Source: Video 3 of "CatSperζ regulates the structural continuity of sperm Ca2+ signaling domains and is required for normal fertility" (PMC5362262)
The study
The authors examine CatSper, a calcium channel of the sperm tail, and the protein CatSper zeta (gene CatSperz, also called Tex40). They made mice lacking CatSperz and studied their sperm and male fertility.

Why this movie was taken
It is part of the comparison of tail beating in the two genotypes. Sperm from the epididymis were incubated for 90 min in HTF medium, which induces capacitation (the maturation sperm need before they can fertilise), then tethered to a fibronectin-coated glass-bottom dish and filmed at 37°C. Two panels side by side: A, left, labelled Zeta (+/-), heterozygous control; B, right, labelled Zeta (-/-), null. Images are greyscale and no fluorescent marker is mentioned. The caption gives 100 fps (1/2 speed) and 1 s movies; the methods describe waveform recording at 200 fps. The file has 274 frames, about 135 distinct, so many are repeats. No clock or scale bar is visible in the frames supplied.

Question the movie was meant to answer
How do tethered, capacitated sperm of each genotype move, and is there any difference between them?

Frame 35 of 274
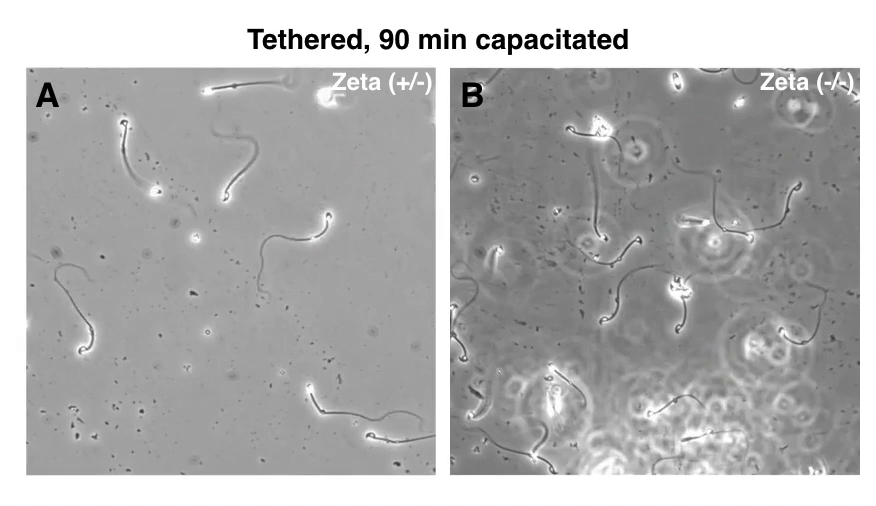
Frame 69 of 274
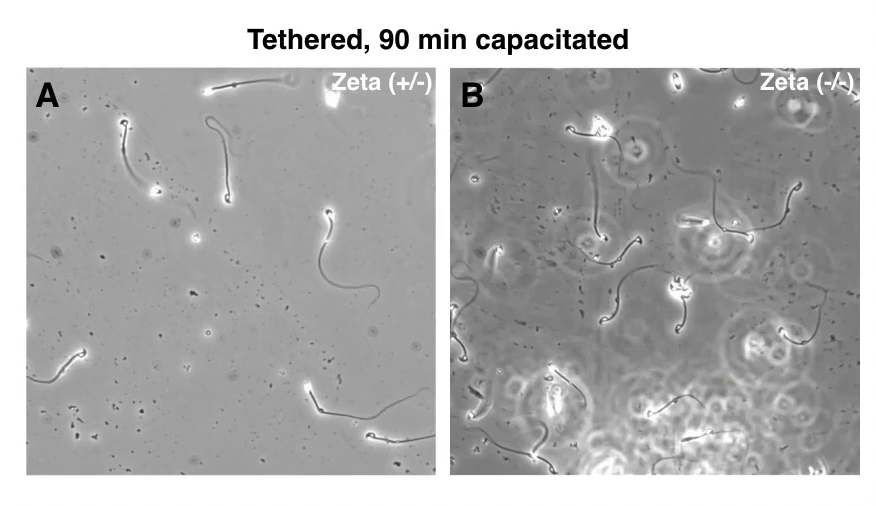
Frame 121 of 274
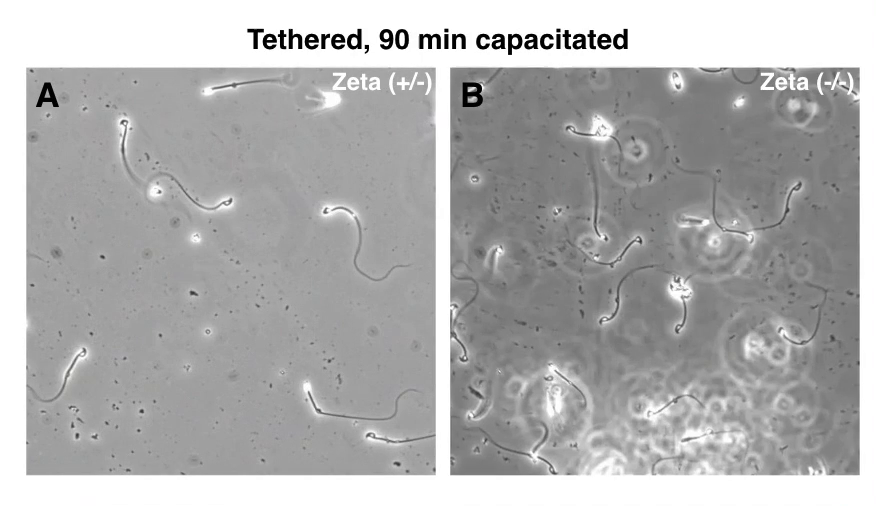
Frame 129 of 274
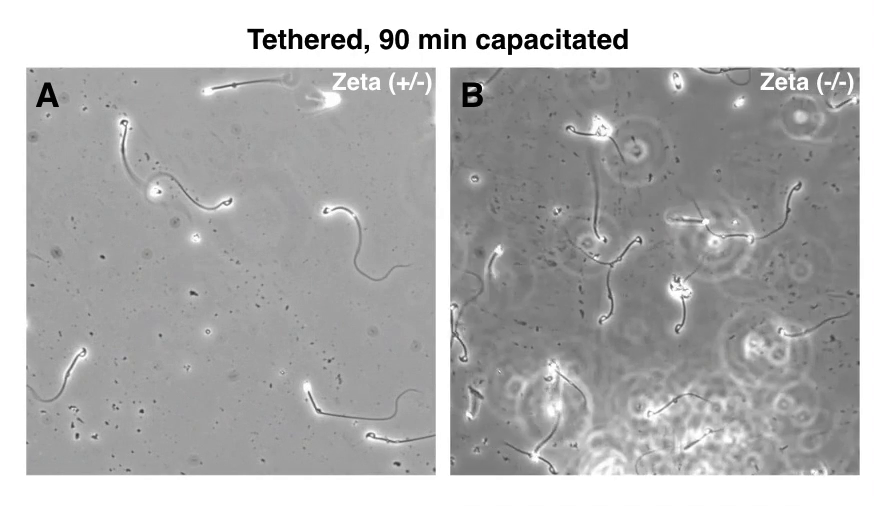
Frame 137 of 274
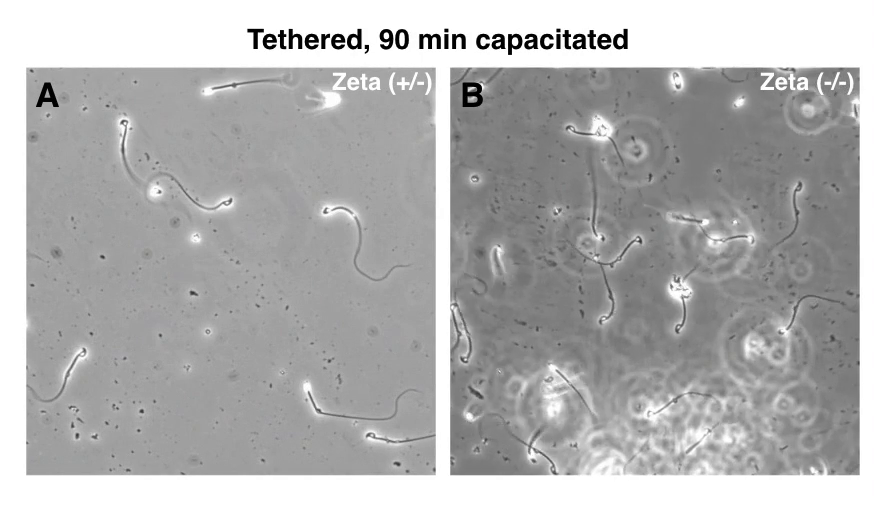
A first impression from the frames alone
Null flagella keep a near-control distal rhythm while the midpiece rarely changes side. Seen: control midpieces flip side about every three frames. Traceable null midpieces mostly keep one shallow curve and swing slowly around the head, with sharper bends near or beyond the midpiece–principal piece junction. One null distal tail re-forms its hook about every six frames, close to a control cycle. Established: beating depends on dynein activity alternating across the axoneme. Inference: loss of zeta spares the oscillator and mainly blocks bend initiation or switching at the base, through passive stiffness, a static dynein bias or altered calcium. This is unexpected because CatSper lies in the principal piece, whereas the visible defect is in front of it.

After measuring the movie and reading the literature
Mutant sperm midpieces stay bent one way
In three of five measurable sperm lacking CatSper zeta, the tail part next to the head never changed bend side in 61 frames, while three control sperm changed 17 to 21 times; the paper already describes this stiffness, and a near-normal rhythm in the mutant tail tip could not be shown.

Two things first. The near-normal rhythm that the first reader saw in a mutant tail tip could not be found: none of four null tails in this movie showed it, while two of three control tails did, the third being clipped by the panel edge. And the proposed causes (passive stiffness, dynein bias, altered calcium) cannot be separated here, because no movie measures stiffness, motors or calcium.

A sperm tail beats because bends form near the head on alternate sides and travel to the tip. That alternation is what the mutants lose. The two panels move in turn for 61 frames each. Three of three freely beating control midpieces changed side 17 to 21 times. Three of five null midpieces never did, holding a bend of about 27 to 34 degrees, whatever threshold was used. A halo-covered fourth null was nearly straight and crossed zero two to seven times depending on threshold; a fifth, zero to five times. The fixed midpieces were not glued: they swung slowly about the head, as kymographs without tracing also show.

In other movies, seven of nine untreated nulls never changed side, but one uncapacitated null did so 26 times and one in 2 mM calcium six times. A minority null in 4 mM calcium changed 16 times. Thirty minutes after an ionophore pulse, three of three nulls changed side, with about half the bend range of three controls. This fits a calcium-dependent bias, and the reduced range leaves room for stiffness.

Beyond the midpiece, nulls do bend, but slowly and mostly to one side. The extreme tips fade and cross other tails, and the sampling may miss a fast beat, so a distal rhythm is unproven rather than excluded. One apparent positive in Video 7 comes from a trace that jumps between tails.

The confirmed part is the paper's own result: rigidity from the midpiece to midway along the principal piece, beating only at the distal end, and an anti-hook bend with the pro-hook bend dysregulated, drawn in Figure 2F. Its model already links the principal piece to the midpiece, and it shows the calcium and ionophore tests, describing the treated null midpiece as largely inflexible. Calcineurin and SPATA33 knockouts also have inflexible midpieces. What remains new is only the counting.

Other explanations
(1) Passive stiffening of midpiece and proximal principal piece. For: calcineurin and SPATA33 knockouts have inflexible midpieces; the paper says altered structure should change mechanics; after ionophore, null midpiece bends are still about half as variable as controls. Against stiffness as the only and fixed cause: 3 of 3 nulls then change side, and one uncapacitated null does so untreated. Needs a stiffness measurement on inactive tails, which no movie offers. About 0.4, not exclusive of the main explanation.
(2) Tethering artefact: midpiece stuck or out of plane. For: control C4 has a fixed kinked midpiece with a moving tail; N5 first appears rolled; the null field has many halos. Against: N1-N3 midpieces swing freely by 61-165 deg. About 0.1 as main cause.
(3) Sampling: a fast null distal beat is aliased and so missed. For: several Video 2 spectra peak near two frames per cycle, close to the sampling limit. Against: no test possible without the original 200 fps files. Concerns only the distal claim; about 0.3.
(4) Choice of cells: one field per genotype, 3 against 5 cells. Videos 2 and 7 reduce but do not remove this, being chosen examples as well. About 0.15 that the contrast is much smaller in an unselected sample (inference).

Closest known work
Nearest: PMC5362262 (source, opened): same cells and phenotype, including rigid proximal flagellum, anti-hook bias, active distal end, and the high-calcium and ionophore tests. Left as new: only the numbers (side-change counts per cell and the null result for a distal rhythm).
PMC8536318 (SPATA33, passages read): inflexible midpiece in Spata33, Ppp3cc and Ppp3r2 knockout mice; differs in gene.
PMC12638846 (ARMH2, passages read): loss of another CatSper component, with EFCAB9 and CatSper zeta also lost; small swing amplitude, no change on capacitation; midpiece side changes not described in those passages.
PMC8147001 (opossum CatSper, passages read): states that EFCAB9 and CatSper zeta form a gate-keeper pair; no mouse null waveform in those passages.
PMC10061002 (calaxin) and PMC8159377 (tethered mouse sperm energetics): search openings only; calcium-dependent asymmetric bends in another organism, and a method that could separate active from passive terms.
The EFCAB9 knockout paper was not returned by searches and not read.

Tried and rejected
Repeated or spliced frames: none inside either moving block. Flip threshold: the contrast holds from 0 to 15 deg for N1-N3, not for N4 and N5 at 0 deg. Tracing error: midpiece overlays good; distal traces of C2, N1 and N10 have bad frames; kymographs without tracing confirm the midpiece contrast. Near-control distal rhythm: not found in the main movie. Pixel spectra: weak method, since the control rhythm shows only as a hump. Video 7/8 noise test: V8 controls h3 and h2 pass for midpiece and distal, h1 fails both (slow beat); null n1 distal passes (5.7 frames, p=0.021) but its trace jumps to a neighbouring tail; n3 and n4 distal fail (p 0.401, 0.405). Video 7 4 mM majority cells: 1 and 6 changes, but they cross each other early, so not counted. Video 10: earlier still frames were the wrong block, now measured; some traces are wrong (for example control h1, frame 170), so the counts are approximate. Head-hook direction in the main movie: heads too small to score.

